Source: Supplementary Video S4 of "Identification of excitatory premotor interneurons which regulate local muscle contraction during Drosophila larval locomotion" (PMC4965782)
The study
The authors look for interneurons of the ventral nerve cord that take part in larval crawling, using calcium imaging, anatomy and optogenetic activation. Two segmentally repeated types are called CLI1 and CLI2.

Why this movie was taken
It is one of a set of behaviour films in which different driver lines, or a no-driver control, are combined with the red-light-gated channel CsChrimson. Here CLI1-Gal4 (tsh-Gal80; R47E12-Gal4, Cha-Gal80) drives UAS-CsChrimson in CLI1 neurons and a few brain cells. One intact, freely moving third-instar larva, fed all-trans retinal, is filmed through a stereomicroscope in greyscale; no fluorescent marker is imaged. Protocol: 20 s without light, 20 s of 660 nm light (about 30–40 µW/mm²), 20 s without, recorded at 15 or 30 frames per second. The file may be trimmed or resampled. The picture is dark in the first frame and bright in the last; the bright picture is probably the red light being on, but this is not stated. No clock or scale bar.

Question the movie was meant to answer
Does switching on CLI1 neurons change the larva's posture or movement, and if so how and for how long?

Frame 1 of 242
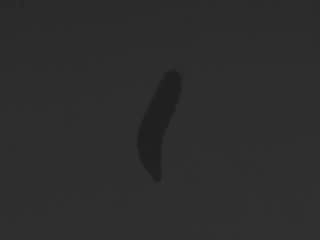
The larva crawls by squeezing a fluid-filled body with segmentally repeated wall muscles. In forward crawling, a wave of contraction passes from tail to head, generally about one per second. Motor neurons in the ventral nerve cord drive each segment in turn, and interneurons time their firing; stronger contraction on one side bends the body for a turn. CLI1 is one such repeated interneuron type. Here it carries CsChrimson, a cation channel that, with retinal bound, opens in red light and depolarises the cell. Illumination therefore asks whether forced CLI1 firing is enough to change muscle output, although the few brain cells in the driver could contribute.

For now the larva is probably in its unstimulated state, since the dim field fits the light-off period. Its body is fairly long and slender with a shallow curve, so neither whole-body shortening nor tight bending is evident, and muscle tone looks roughly balanced, with slightly more shortening along the concave side. The more pointed end is probably the head, but only its direction of travel will settle that. The frame shows only the silhouette, so segments and any contraction wave are unresolved, and one image cannot tell crawling from a pause.

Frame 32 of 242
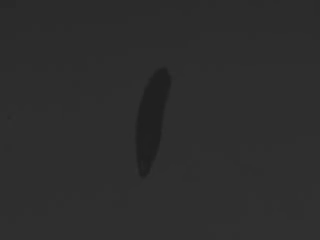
The larva is already crawling before stimulation and probably makes one forward stride here. The field is still dim, so CsChrimson is probably closed and the muscle pattern is the cord's own baseline. The body first shortens as the blunt end is drawn in, then holds while the tapered end rounds up as if retracted. That end next reaches out and the body lengthens by about a tenth, before the blunt end follows and the body shortens again. This cycle fits segments contracting in turn and pushing body fluid into relaxed ones, but the travelling wave itself is not resolved.

The larva stays near the same place in view, but a speck that appears late in the interval shifts backward past it. If the speck is fixed to the dish, the blunt end gains about a sixth of a body length toward the tapered end, and the dish was moved to follow the animal. This suggests that the tapered end is the head. It also swings sideways and the initial bend in that half largely straightens, so longitudinal muscle contraction there has become more even between left and right.

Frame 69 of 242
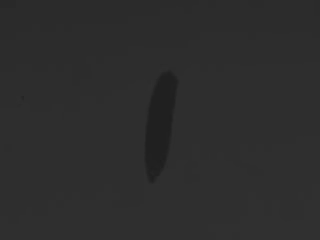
The larva now appears to take one crawling stride toward its tapered end, which makes that end very probably the head. After a near pause, the tapered end reaches out and the body lengthens; the blunt end is then drawn up and the body shortens again. Measured against the speck, if it is fixed to the dish, both ends gain about a fifth of a body length, and then progress nearly stops. The dish was probably moved to keep the larva in view, which hides most of this travel.

Front segments probably relax and extend while more posterior longitudinal muscles shorten and push body fluid forward. The segment-by-segment wave is still unresolved, so its order is inferred. The body also stays fairly straight, so left and right muscles remain roughly balanced. Because the field is still dim, this is probably baseline behaviour: an intact crawling circuit, with pauses between strides, against which CLI1 activation can be judged.

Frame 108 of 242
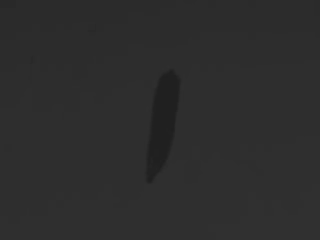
The larva keeps crawling headfirst, with its cord apparently producing two more forward strides separated by a brief hold. Before each reach the head end rounds up and the front of the body broadens; the tapered end then reaches out, narrows and lengthens the body, by nearly a tenth the first time and about 5% the second, before it shortens again. Judged against the same speck, now faint, both ends advance, nearly stop, then advance again, for a total of about a third of a body length. The larva stays in view probably because the dish is being shifted back. This further supports the tapered end being the head.

Each cycle probably reflects one tail-to-head wave of motor neuron firing: shortening segments push body fluid and gut forward, while the head segments are drawn in, relax and then re-anchor. A gain of close to a fifth of a body length per stride is what other third-instar larvae achieve [PMC9199175]. The wave itself is still unresolved. The head end angles slightly to one side without a sharp turn, so left-right muscle drive stays nearly even. The field remains dim, so this rhythm is probably still the unstimulated baseline, with no evidence of a CLI1 effect yet.

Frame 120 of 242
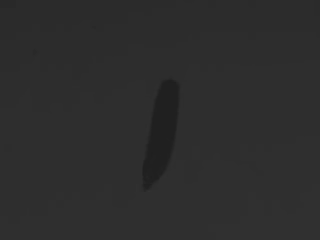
The larva takes another forward stride, and this time the order of events supports a wave running from tail to head. After a brief hold, the tail is drawn forward while the head advances much less, so the body shortens by about 5%. The head tip pulls in and the front of the body becomes broader and blunter. Only then does the head reach out again as a narrow tip, restoring most of the length, while the tail keeps following. Judged against the speck, the whole animal gains roughly an eighth of a body length.

Posterior longitudinal muscles probably shorten first and push body fluid and gut into the front segments, whose later relaxation lets the head extend. Retraction of the head segments into the thorax could also explain the blunting. Individual segments are still unresolved. The front half curves slightly without turning sharply. The dim field suggests that CLI1 neurons are still unstimulated, so this pause and stride belong to the baseline.

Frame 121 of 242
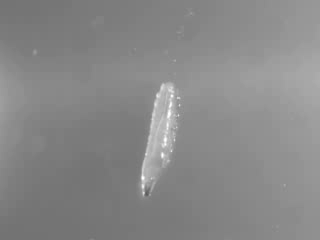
Red light has probably just come on, so CsChrimson should be opening in CLI1 neurons, but the larva's posture does not yet show an effect. The field goes from dim to bright within one frame, while body length, slender shape and slight curve of the front half stay almost the same. Channels of this type open within milliseconds, but the signal must still pass through motor neurons to slow body-wall muscle, so one frame may be too soon to judge. Judged against the speck, head and tail each advance by about 4% of body length, which probably continues the stride already under way.

The new illumination also settles the body axis: the tapered tip contains the dark mouth hooks and head skeleton, so it is the head, as inferred earlier. The pale lines running lengthwise are probably the air-filled tracheal trunks. They stay long and smooth, with no sign of strong local shortening.

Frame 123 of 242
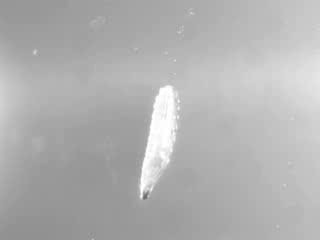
The larva is still finishing its forward stride, and CLI1 activation has not yet visibly interrupted it. Judged against the stationary specks, head and tail both move headward by about 2–3% of body length. The body is as long as before, near the full reach of its stride, and the head keeps its narrow, extended tip around the mouth hooks, so the longitudinal muscles are neither contracting together nor bending the animal.

The field is brighter again, but the half-bright picture was probably only partly exposed to the light as it came on, so this need not be a second step in stimulation. CLI1 neurons have then been lit for roughly a tenth of a second and are probably depolarising, but a wave already travelling along the cord could carry on before extra CLI1 drive alters motor neuron firing. Natural completion of the stride explains the movement equally well. The rear flank looks more scalloped, which could be cuticle folding between shortening segments, but overexposure of the body makes that uncertain and hides the tracheae.

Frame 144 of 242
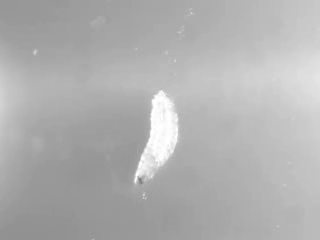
The larva stops striding and contracts along much of its body, the first change that could be a response to CLI1 activation. It begins almost at once, probably within about a quarter of a second of light onset: the tail is drawn up by about 5% of body length and then holds, while the head draws steadily back by about 14%, leaving small specks where the mouth hooks had been. Both ends close on the middle, so this is neither a forward stride nor backward crawling. The body shortens by about 12% along its curve and becomes slightly broader. Much of that is the shortening that ends every stride, but here the head is not kept planted while the tail follows, no new reach comes, and the body ends about 5% shorter than at its shortest before the light.

CLI1 neurons, described as putative excitatory premotor cells [PMC5907184] and here firing together, probably excite motor neurons in many segments at once, replacing a travelling wave with sustained tone. The bend of the front grows steadily as well, from about 10° to 40°, suggesting stronger shortening on the concave side. The driver's brain cells could contribute. A startle at the light itself is less likely, because the no-driver larva filmed in the same way keeps striding when its light comes on.

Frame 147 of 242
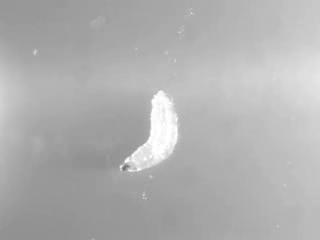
The larva now bends its front third sharply toward the side that was already concave, so shortening along the body has given way to a strong left-right difference in muscle drive. The head swings through about 30° in quick steps while the tail and rear half stay put, probably anchoring the sweep. Longitudinal muscles in the thoracic and first abdominal segments probably contract on the inner side and relax or stretch on the outer side. Head and tail come closer, but length along the curve barely changes, so this is bending rather than further squeezing.

This weakens my idea of uniform, sustained tone: the front segments remain mobile and one-sided. If CLI1 neurons are driven equally on both sides, the asymmetry must arise elsewhere, perhaps from uneven expression, brain input or the initial curve. Larvae also sweep their heads when pausing or sensing light, so this single bend cannot yet be credited to CLI1.

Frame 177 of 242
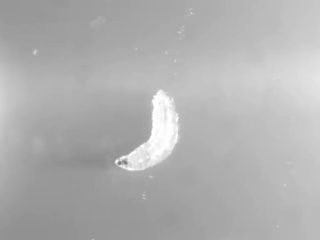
The larva stays halted with its rear two-thirds fixed, while only the head and thorax stay mobile. The head reaches further into the bend by about a tenth of body length until it points almost at right angles to the rear, turns its narrow tip, then nearly holds and finally draws back by a few percent. The tail does not follow, so no stride is completed, although similar stretches before the light contained one or two. The cord is therefore not producing a full tail-to-head wave.

The head's extension regains about half of the lost length, so front segments can still relax strongly and the early shortening is not a lasting, whole-body squeeze. Sustained CLI1 firing probably excites motor neurons enough to hold the rear segments and keep a new wave from starting, leaving front circuits freer. The rear neither shortens nor broadens further, so a quiet pause with head sweeping would look much the same; larvae often pause and sweep the head by one-sided contraction of front segments [PMC3156121]. What favours CLI1 is the halt's persistence under light, when the no-driver larva goes on striding, but one animal of each kind cannot settle it and the light-off period is still to be seen.

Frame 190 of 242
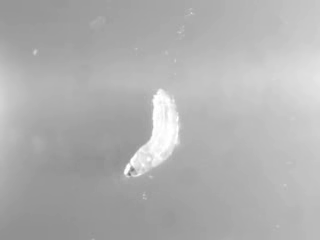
The larva begins to undo its bend but still does not crawl, so its front circuits can reverse their left-right drive while the rear of the body stays halted. The head first holds nearly still, creeping back only slightly. It then swings quickly outward by about 20°, toward the line of the body, and draws in by about 5% of body length. The tail and rear half barely move, so they probably remain the anchor and no tail-to-head wave completes.

Longitudinal muscles on the inner side of the thorax probably relax while those on the outer side shorten. The mouth hooks turn with the head, and a crease forms behind them, suggesting that head segments are also being retracted. This brief, reversible swing makes a rigid contraction of the whole body unlikely. It fits CLI1 drive holding back new strides while sparing head movements, but ordinary exploratory sweeping during a pause would look the same. The field remains bright, so recovery after light-off is still untested.

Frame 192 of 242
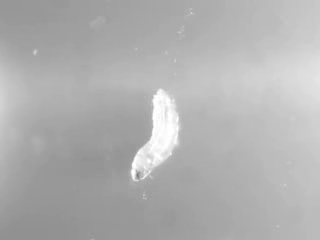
The larva keeps unbending its head and thorax while the rest of the body stays halted, so front muscle drive is still shifting toward the outer side of the bend. In a single quick step the head swings about another 15° toward the body line, moving by nearly a tenth of body length. A change this fast suggests active muscle contraction rather than slow relaxation.

Longitudinal muscles on the outer side of the thorax probably shorten: the outer flank flattens and puckers just behind the mouth hooks, while the inner flank bulges as its muscles relax. This is better evidence for active outer-side contraction than the swing alone, because passive recoil should pucker the cuticle less. The head tip also looks blunter, perhaps from slight retraction.

The tail and rear half do not advance, so the larva is redirecting its head, not striding. With the field still bright, CLI1 drive and ordinary head sweeping remain equally possible explanations for this movement.

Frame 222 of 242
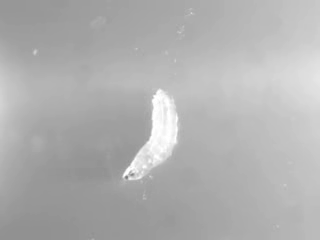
The larva sweeps its head out and then back into the bend, so the unbending I described was only the first half of a two-way sweep. The head first draws in, leaving the front broad and the body at its shortest, while it swings outward by nearly another tenth of body length. It then reaches forward, regaining about a tenth of body length, and returns gradually across about a sixth of a body length, ending as a narrow, extended tip.

Longitudinal muscle drive in the thorax has therefore probably switched sides, and the final narrowing suggests that fluid pressure is extending relaxing head segments. The tail and rear half hardly move, so this retraction and reach do not become a stride.

This sustained halt now spans the time of about four baseline strides, which fits CLI1 activation suppressing new waves while sparing the head. Prolonged exploration or a light response still fits too, although the no-driver larva keeps striding in its light period. Because the light came on about halfway through the file, and its last frame is also bright, recovery after light-off is probably not included.

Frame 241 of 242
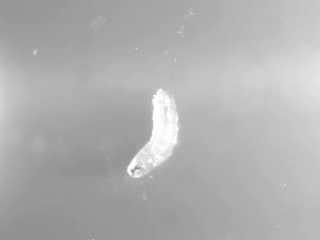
The larva reaches a little further with its head and then pulls the head back in, while the rest of the body stays halted. The tip first narrows and extends by about 4% of body length, turning slightly further into the bend. It then withdraws by about 8%, the mouth hooks move back with it, and the front becomes broad and rounded. Muscles of the head and thorax have probably switched from relaxing under fluid pressure to active retraction, packing the head segments into the thorax.

In a normal stride the tail is drawn forward as the head retracts, as it was before the light. Here the tail holds its place, so this looks like a local head movement without a body wave, although a late-starting stride cannot be excluded at the end of the file. The light-on period therefore shows early shortening and a lasting halt with a mobile head. That fits CLI1 drive disrupting waves, but duration after light-off and specificity to CLI1 remain untested here.

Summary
The larva crawls when interneurons in its ventral nerve cord time motor neurons segment by segment, so that muscle shortening passes from tail to head and pushes body fluid forward. In the dim, probably unstimulated half (frames 1–120), the larva makes forward strides about every 25 frames, the fifth still under way when the light comes on. Each gains about a fifth of a body length, and length changes by about 5–10% as the head retracts, reaches out and the tail follows. The light probably comes on at frame 121, when CsChrimson should depolarise CLI1 neurons. The body is then near full stretch, and the current stride continues to about frame 123. From about frame 126 the head draws back, and by frame 144 head and tail have closed in, shortening the body by about 12%, to some 5% below its shortest before the light. The front third bends sharply by frame 147 and stands almost at right angles to the rear by frame 158, then sweeps out, back and in again (frames 177–241). The tail stays put from about frame 131 to the end, so no stride is completed. The file has no clock, but its regularly repeated pictures fit 15 pictures per second shown at 24. On that basis each half lasts about 5 s and strides come about once per second, as in other third-instar larvae [PMC9199175].

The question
The movie answers partly. When the light comes on, this larva shortens, stops crawling and bends its front, with its head still mobile. Frames 1–120 show the strides, frames 126–144 the change, and frames 147–241 the halt. Shortening beyond the normal stride range fits CLI1 neurons, described as putative excitatory premotor cells [PMC5907184], exciting many motor neurons together and disrupting the travelling wave. The companion films support this. The no-driver larva makes about five more strides in the same light and shows no lasting halt, while larvae with the combined CLI driver or the CLI2 driver shorten clearly, the combined driver most of all. The halt lasts to the end, for the time of four to five strides, but light-off is missing, so its full duration and recovery are unknown. A response to light alone is now less likely; spontaneous exploration or the driver's brain cells remain possible, and one larva per genotype cannot prove that CLI1 caused the change.

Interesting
1. The head and thorax keep moving while the rear stays halted (frames 147–241). CLI1 drive may affect abdominal circuits more, or head sweeping may use separate circuits; control of turning has been placed in the thoracic cord [PMC5907184]. The split is clear; its cause is uncertain. Mapping CsChrimson expression by segment and illuminating restricted segments would test this.

2. The shortening persists only in part. After frame 144 the body, measured along its curve, averages about 6% shorter than before the light. It swings from about 12% shorter to nearly normal as the head retracts and extends, and frame 241 catches it retracted. This suggests some sustained muscle tone with a free front, rather than a steady whole-body contraction. Confidence is moderate, because overexposure blurs the outline. Muscle calcium imaging and segment-length tracking, with no-driver controls, would distinguish these.

3. The bend stays on one side despite sweeps in both directions. The front was already turned about 10° to that side when the light came on, although the larva began the film bent the other way. The posture at light onset, or uneven CLI1 activation, might set left-right bias. This is a weak guess from one animal, and the combined-driver larva bends first one way and then the other. Repeated trials starting from opposite curves, or one-sided CsChrimson expression, would test it.

